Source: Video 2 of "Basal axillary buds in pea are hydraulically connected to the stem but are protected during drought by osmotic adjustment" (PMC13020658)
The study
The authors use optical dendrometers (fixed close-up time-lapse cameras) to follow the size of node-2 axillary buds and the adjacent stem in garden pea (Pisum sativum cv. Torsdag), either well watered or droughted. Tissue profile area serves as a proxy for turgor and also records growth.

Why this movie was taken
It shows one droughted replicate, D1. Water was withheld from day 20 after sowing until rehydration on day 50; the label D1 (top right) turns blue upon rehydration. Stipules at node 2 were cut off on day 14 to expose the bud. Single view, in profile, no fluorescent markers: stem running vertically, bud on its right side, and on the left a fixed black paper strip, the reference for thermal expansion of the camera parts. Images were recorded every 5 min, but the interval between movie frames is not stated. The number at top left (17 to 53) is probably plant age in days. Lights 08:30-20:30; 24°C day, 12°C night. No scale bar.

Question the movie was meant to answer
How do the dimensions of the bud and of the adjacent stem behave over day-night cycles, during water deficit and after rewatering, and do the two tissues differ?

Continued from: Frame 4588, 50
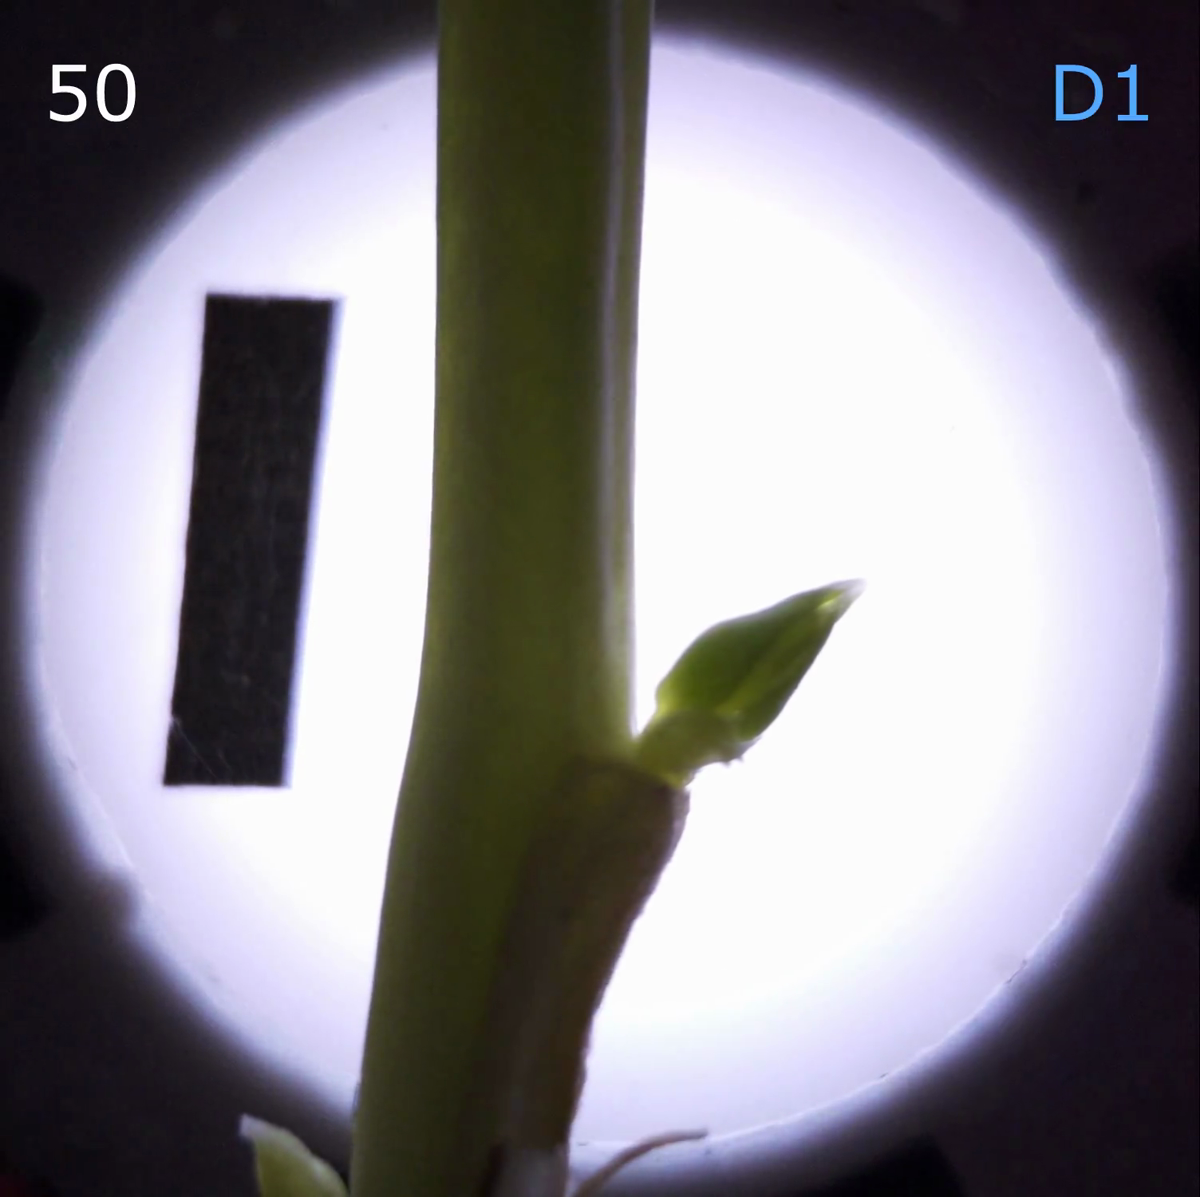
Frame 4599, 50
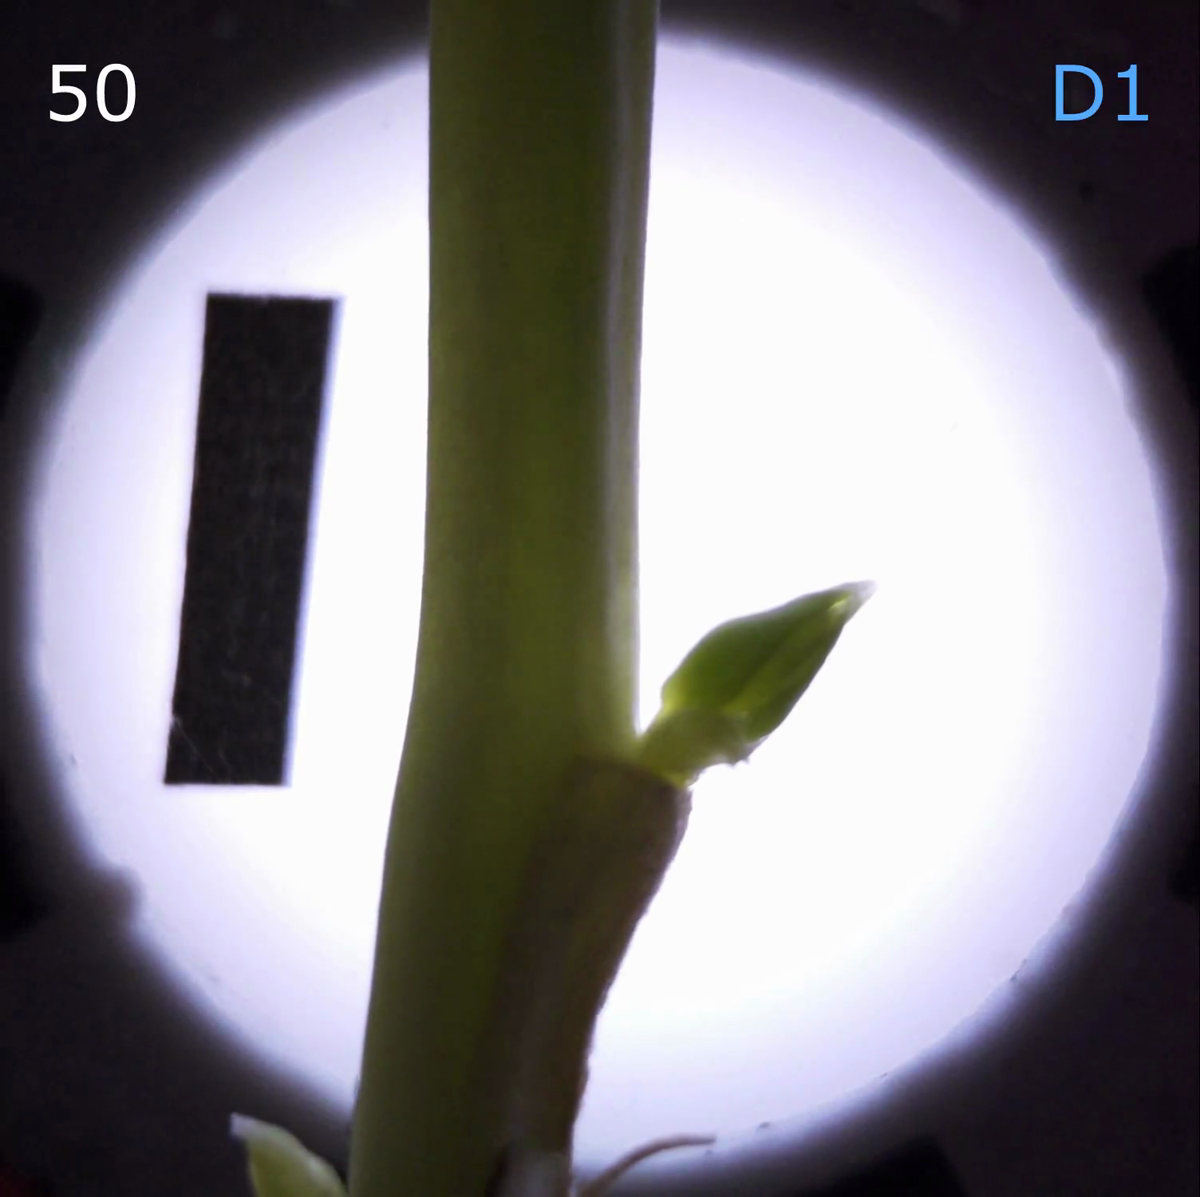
The stem keeps refilling after rewatering and is now close to the width it had before the drought shrinkage began. Above the node it widens by a further 6-7%, both flanks moving outward while the reference strip holds still, and the remaining rib facing the bud becomes broader and fainter. Cortical cells are probably still drawing water from the relaxed xylem, so turgor rises and pushes out the sunken tissue between the firmer strands. Recovery this complete within a few hours of watering suggests that most of the loss was elastic and reversible rather than caused by cell death.

The bud is enlarging too, by about 2% in length and 5% in profile area. Since watering its profile has grown by about an eighth, more than the few percent it lost late in the drought, so it is now larger than at any earlier point. Refilling alone cannot easily account for that; restored turgor has probably begun to stretch its walls, although elastic over-inflation is possible. Its tip no longer rises, and the bud leans out by about a degree. Continued stem swelling without lifting weakens the simple re-angled-attachment explanation; recovery of stalk turgor, now perhaps complete, may have contributed.

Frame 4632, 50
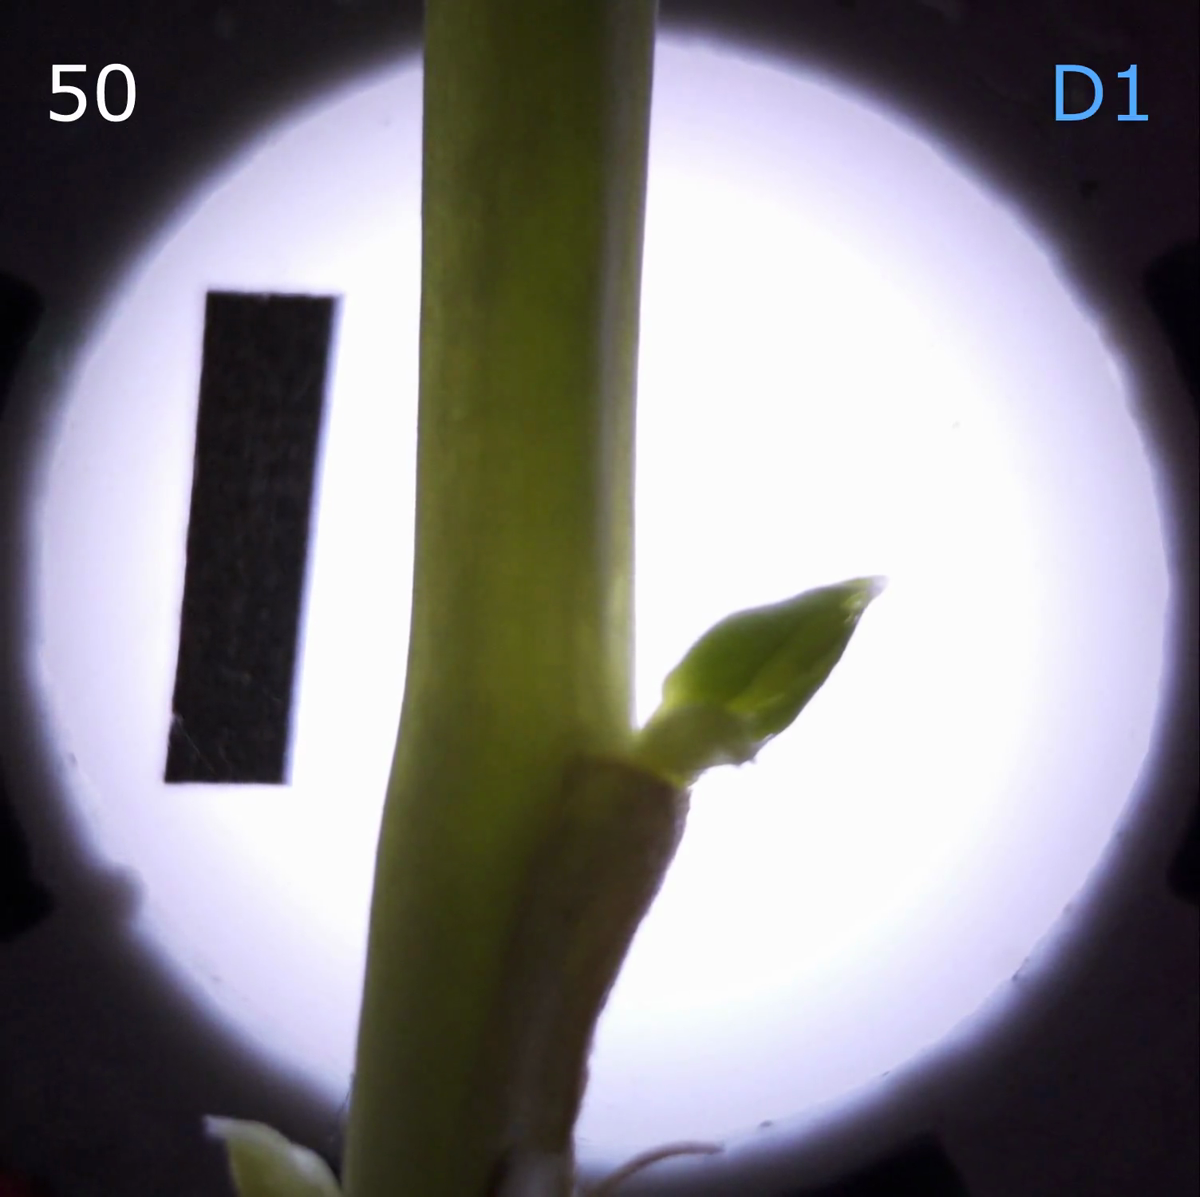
The node-2 bud is now enlarging rapidly while the stem's refilling tapers off. Over nearly six hours the bud's profile area grows by about 12% and its length by about 4%, while its base hardly shifts; it broadens more than it lengthens. The bud is now over a fifth larger in profile than at any time in the drought and shows no sign of slowing, so this is probably irreversible wall expansion driven by restored turgor rather than refilling. Its leaves stay wrapped, so outgrowth is not shown. The lower shoot also pushes steadily outward.

Above the node the stem gains only another 3-4%, most of it early, and ends slightly wider than before the drought shrinkage, while the whole axis shifts a little away from the bud. Slower filling is expected as cortical turgor rises and the water-potential gradient from the xylem shrinks. The stem also transmits much more light than before. Air spaces in its cortex may have partly filled with water pushed up by root pressure, or swollen cells may scatter less light; nothing here separates these.

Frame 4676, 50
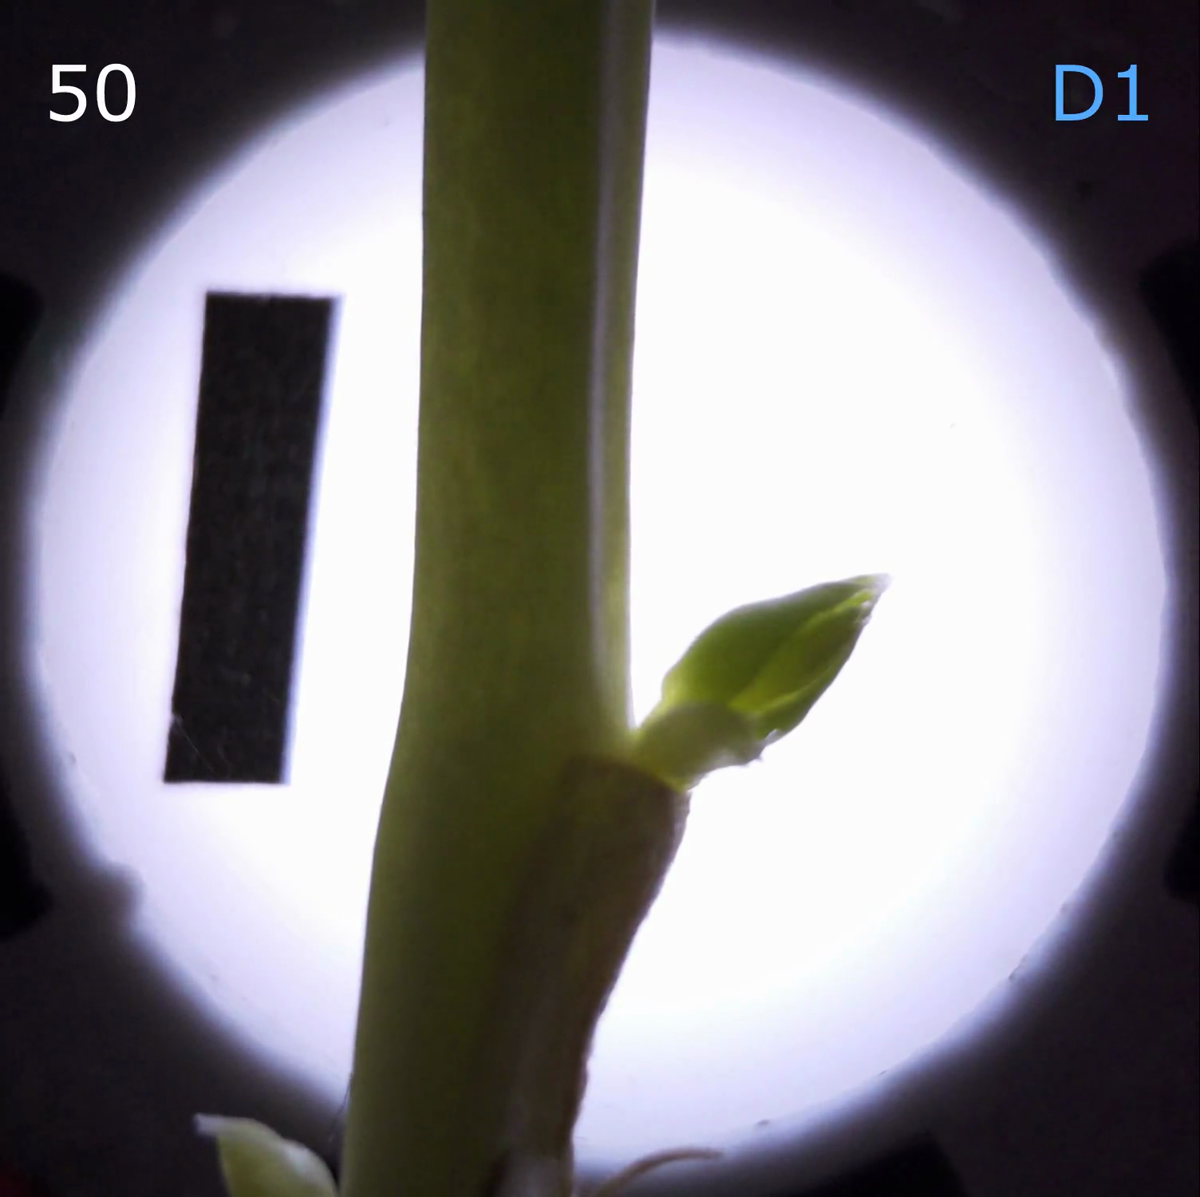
The node-2 bud keeps growing at an almost steady rate while the stem passes its refilling peak and gives back a little water. The bud's profile area rises by a further 12% and its length by about 3%, its base stays put and its short stalk looks fuller. Refilling should slow as tissue approaches full turgor, so this steady gain, now running against the stem, points to wall expansion in the bud's own cells. The lower shoot also extends outward, so lateral shoots at more than one node are growing or gaining water. The bud's leaves remain wrapped.

Above the node the stem narrows by about 2-3% from mid-afternoon into the late evening, mainly on the bud-facing flank, as the rib there sharpens again. It also loses most of its extra translucency, which fits surplus water draining from its tissue. On the last drought days the stem was usually refilling or holding steady by these hours, so this is not simply the old rhythm. Reopened stomata may again draw on the cortex, or water may be passing on to drier leaves and growing shoots. Most of the recovery remains.

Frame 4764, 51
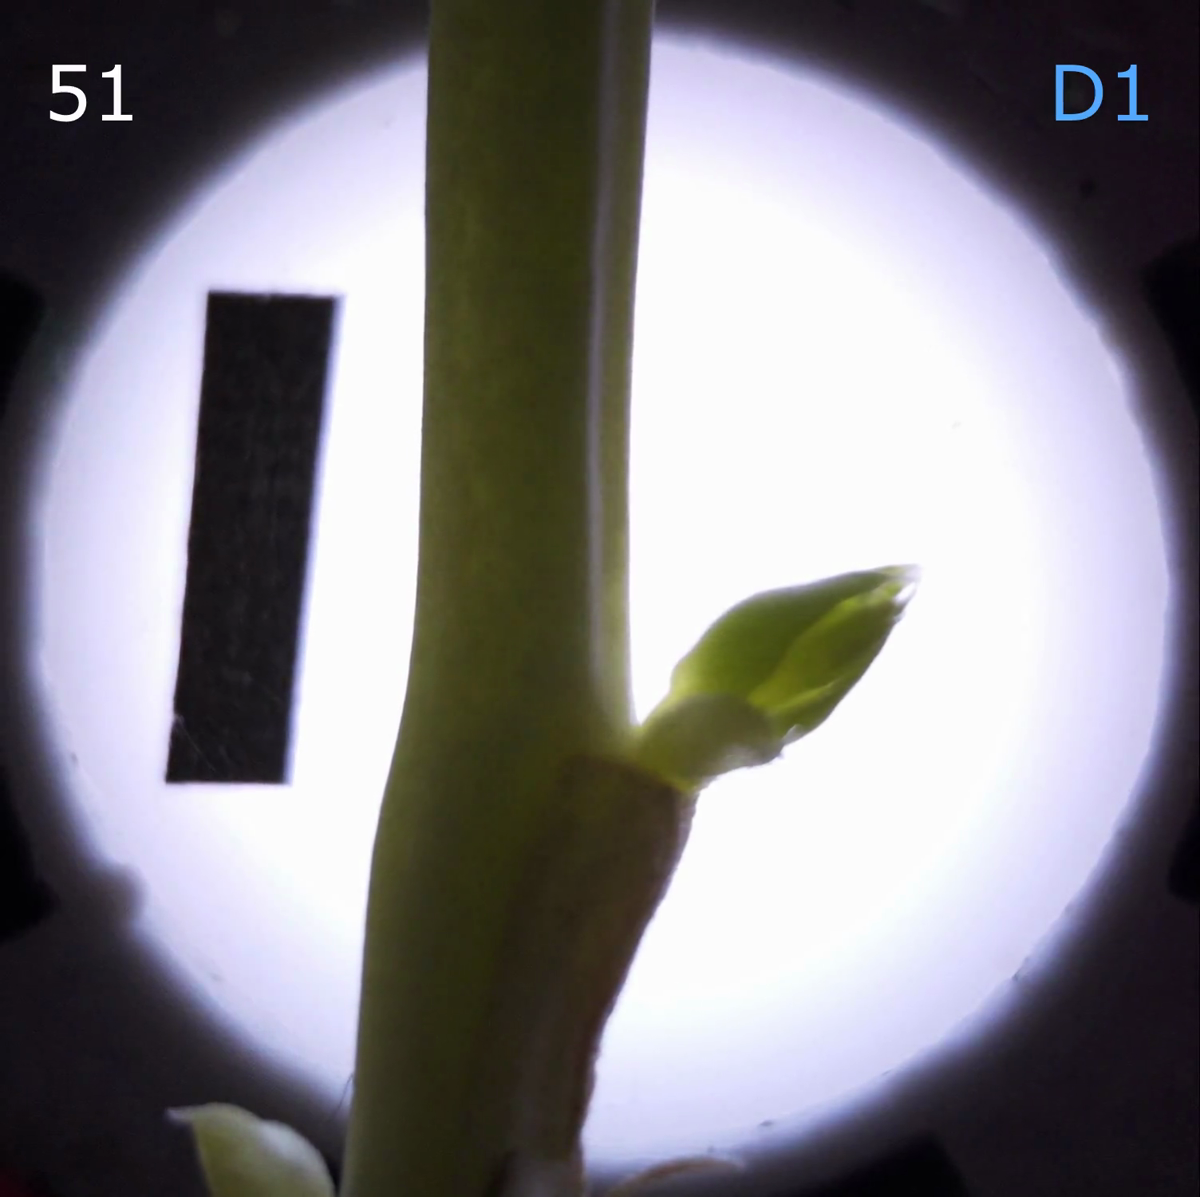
The node-2 bud keeps growing strongly, while the stem returns to a daily rhythm of filling and loss. From late on day 50 to early afternoon on day 51 the bud's profile area grows steadily by about 20% and its length by about 8%, through both night and day. It is now about two thirds larger in profile than before the stem shrank and refilled, so rehydration alone cannot explain it. Restored turgor has probably exceeded the yield threshold again, letting the walls expand irreversibly. Both the short stalk and the folded leaves contribute, and the stalk's outer end moves away from its fixed base. Relaxed drought signals such as ABA, which is reported to accumulate in buds under water deficit (PMC10400159), or weaker inhibition by a stressed shoot tip could also help.

The stem regains about 1% overnight and then narrows by 2-3% after lights-on, which suggests that leaves are transpiring again and drawing on the cortex. The lower shoot also pushes clearly outward, so release is not confined to one bud. The leaves look slightly looser at the bud's tip but remain largely wrapped, so sustained outgrowth is likely but not yet established.

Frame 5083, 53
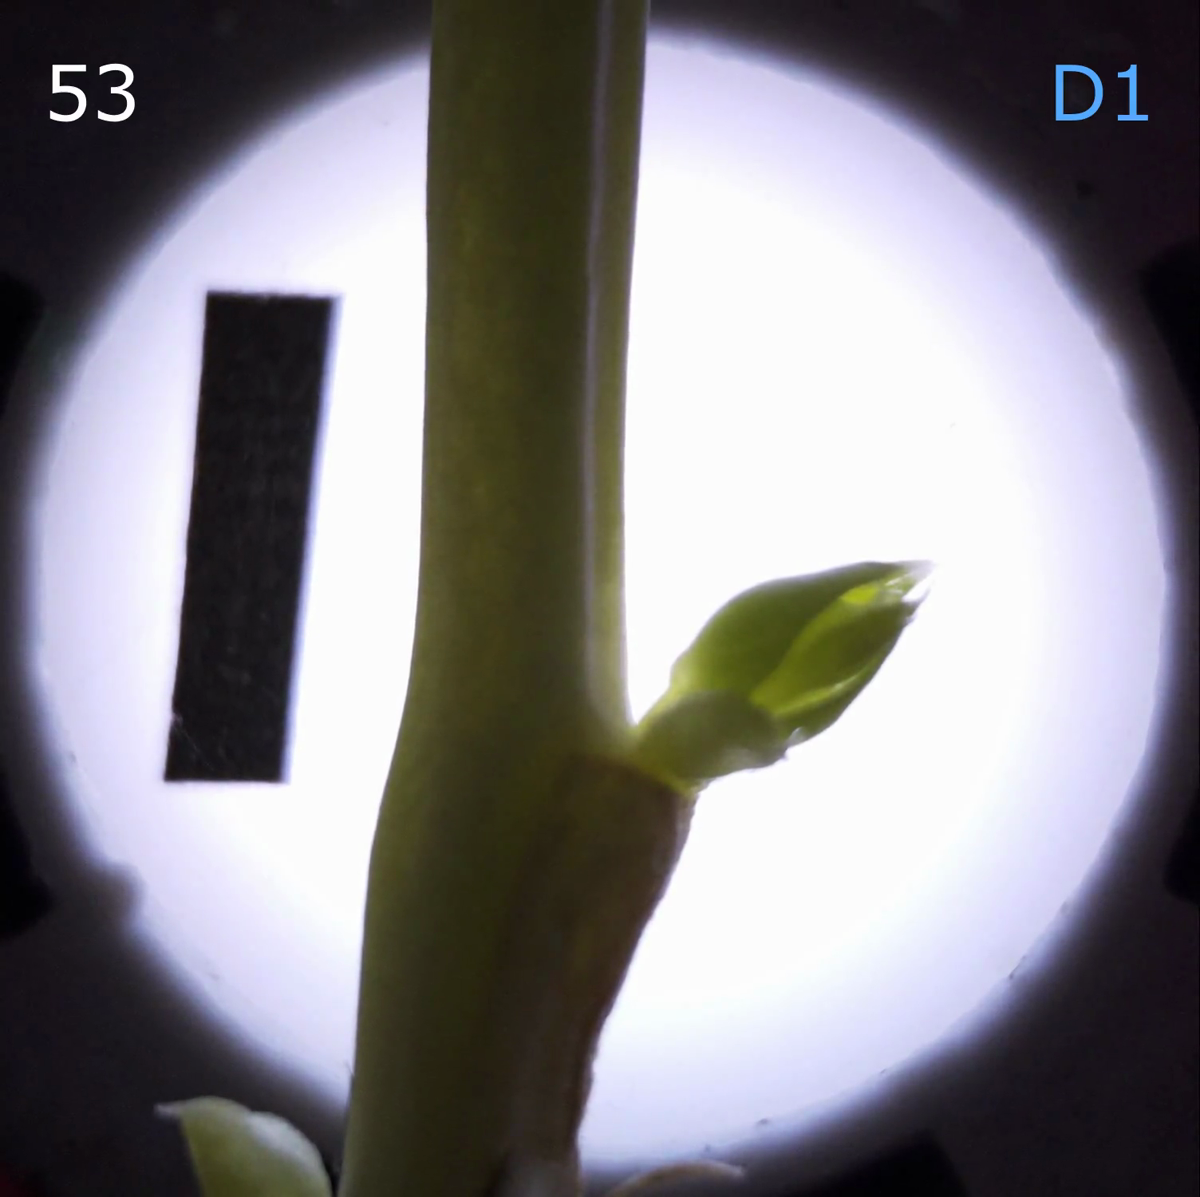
The node-2 bud grows on to about midday on day 52 and then almost stops, while the stem slowly loses width, so the two tissues still move in opposite directions. The bud gains about 13% in profile area and 3-4% in length, with its base fixed, and roughly three quarters of the area gain comes in the first day. None of the earlier gain is given back, which supports lasting wall expansion over reversible swelling, though the slowing weakens any idea of accelerating release. Fewer stored sugars, renewed inhibition by the recovering shoot tip, or lower turgor could each explain it.

Near the bud's tip more light passes between the folded leaves, so they are probably beginning to part, but no leaf has unfolded. The lower shoot also extends outward.

The stem narrows each day and refills only partly each night, so its pre-dawn width falls by about 2% from day 52 to 53, and it ends about 3% narrower while refilling again from its day-53 low. Recovered transpiration probably draws on its cortex faster than the roots resupply it, perhaps because drought has left root uptake impaired. It remains far wider than at the drought minimum, so most of its rehydration persists.

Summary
At node 2, a restrained axillary bud and the main stem draw on the same water supply but respond differently. Turgor both fills elastic tissue and drives irreversible wall expansion. From day 17 to 35 the stem thickened by about 14%, mainly in evening steps, and the bud lengthened by about a quarter, in a burst on day 24 and a longer spell on days 28-31, well after watering stopped; growth in stem width and bud length then nearly halted. From about day 36 the stem shrank by day and refilled by night, with its ribs emerging as cortical cells probably lost water. Meanwhile the bud broadened, its profile area rising by about 17% up to day 42. Stem recovery weakened until a minimum on days 49-50, about 17% below day 35, while the bud lost only about 5% of its profile area. After rewatering early on day 50 the stem refilled within hours, briefly exceeding its former width, so most of its loss was reversible; it then drifted down. The bud began enlarging with the stem but did not stop: by day 53 its profile area had nearly doubled and its length risen by a quarter, with its leaves starting to part. This indicates growth beyond rehydration.

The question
The movie answers well for this replicate. The tissues differ: the stem narrows from day 36 to 50 while the bud first broadens, then barely shrinks. The stem swells after rewatering and ends about 5% below its day-35 width, whereas the bud enlarges beyond any earlier size. Daily cycles appear in both, smaller by day and larger by night, opposite to the reference strip's thermal change. The stem's swing is well under 1% at first, then roughly 2-5% during drought; the bud's profile swings by only about 1-2% throughout. In well-watered plants of the same study, stems kept thickening through days 30-35, whereas two other droughted plants also levelled off, so drought probably caused the plateau. Profile size does not measure turgor directly, and bud growth varies between plants.

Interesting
First, the bud broadened and darkened while the stem beside it was losing water, and after rewatering it grew at once, as did a lower shoot, probably another axillary bud. Buds may hold turgor through solutes or isolation and be poised to grow when water returns. I am confident of the growth, but not of this cause. Bud osmotic potential, ABA and sugar measured through drying and rewatering, with auxin applied to a decapitated tip, could separate water from hormonal release.

Second, the bud sank as the stem shrank and rose early in its refilling, yet leaned back out while the stem still swelled. Its short stalk may therefore have its own turgor response, besides being re-angled by the stem. I am moderately sure of the movement. Pressure-probe readings in the stalk and strain mapping at the node would test this.

Third, the stem shrank unevenly: ribs sharpened at water loss and blurred at refilling, and at its fullest after rewatering the stem became briefly more translucent. Cortical cells may act as a water store between stiffer strands, with air spaces flooding when refilling overshoots. I am fairly confident of the pattern, less of the tissue. MRI or micro-CT through a drying and rewatering cycle could locate the water.

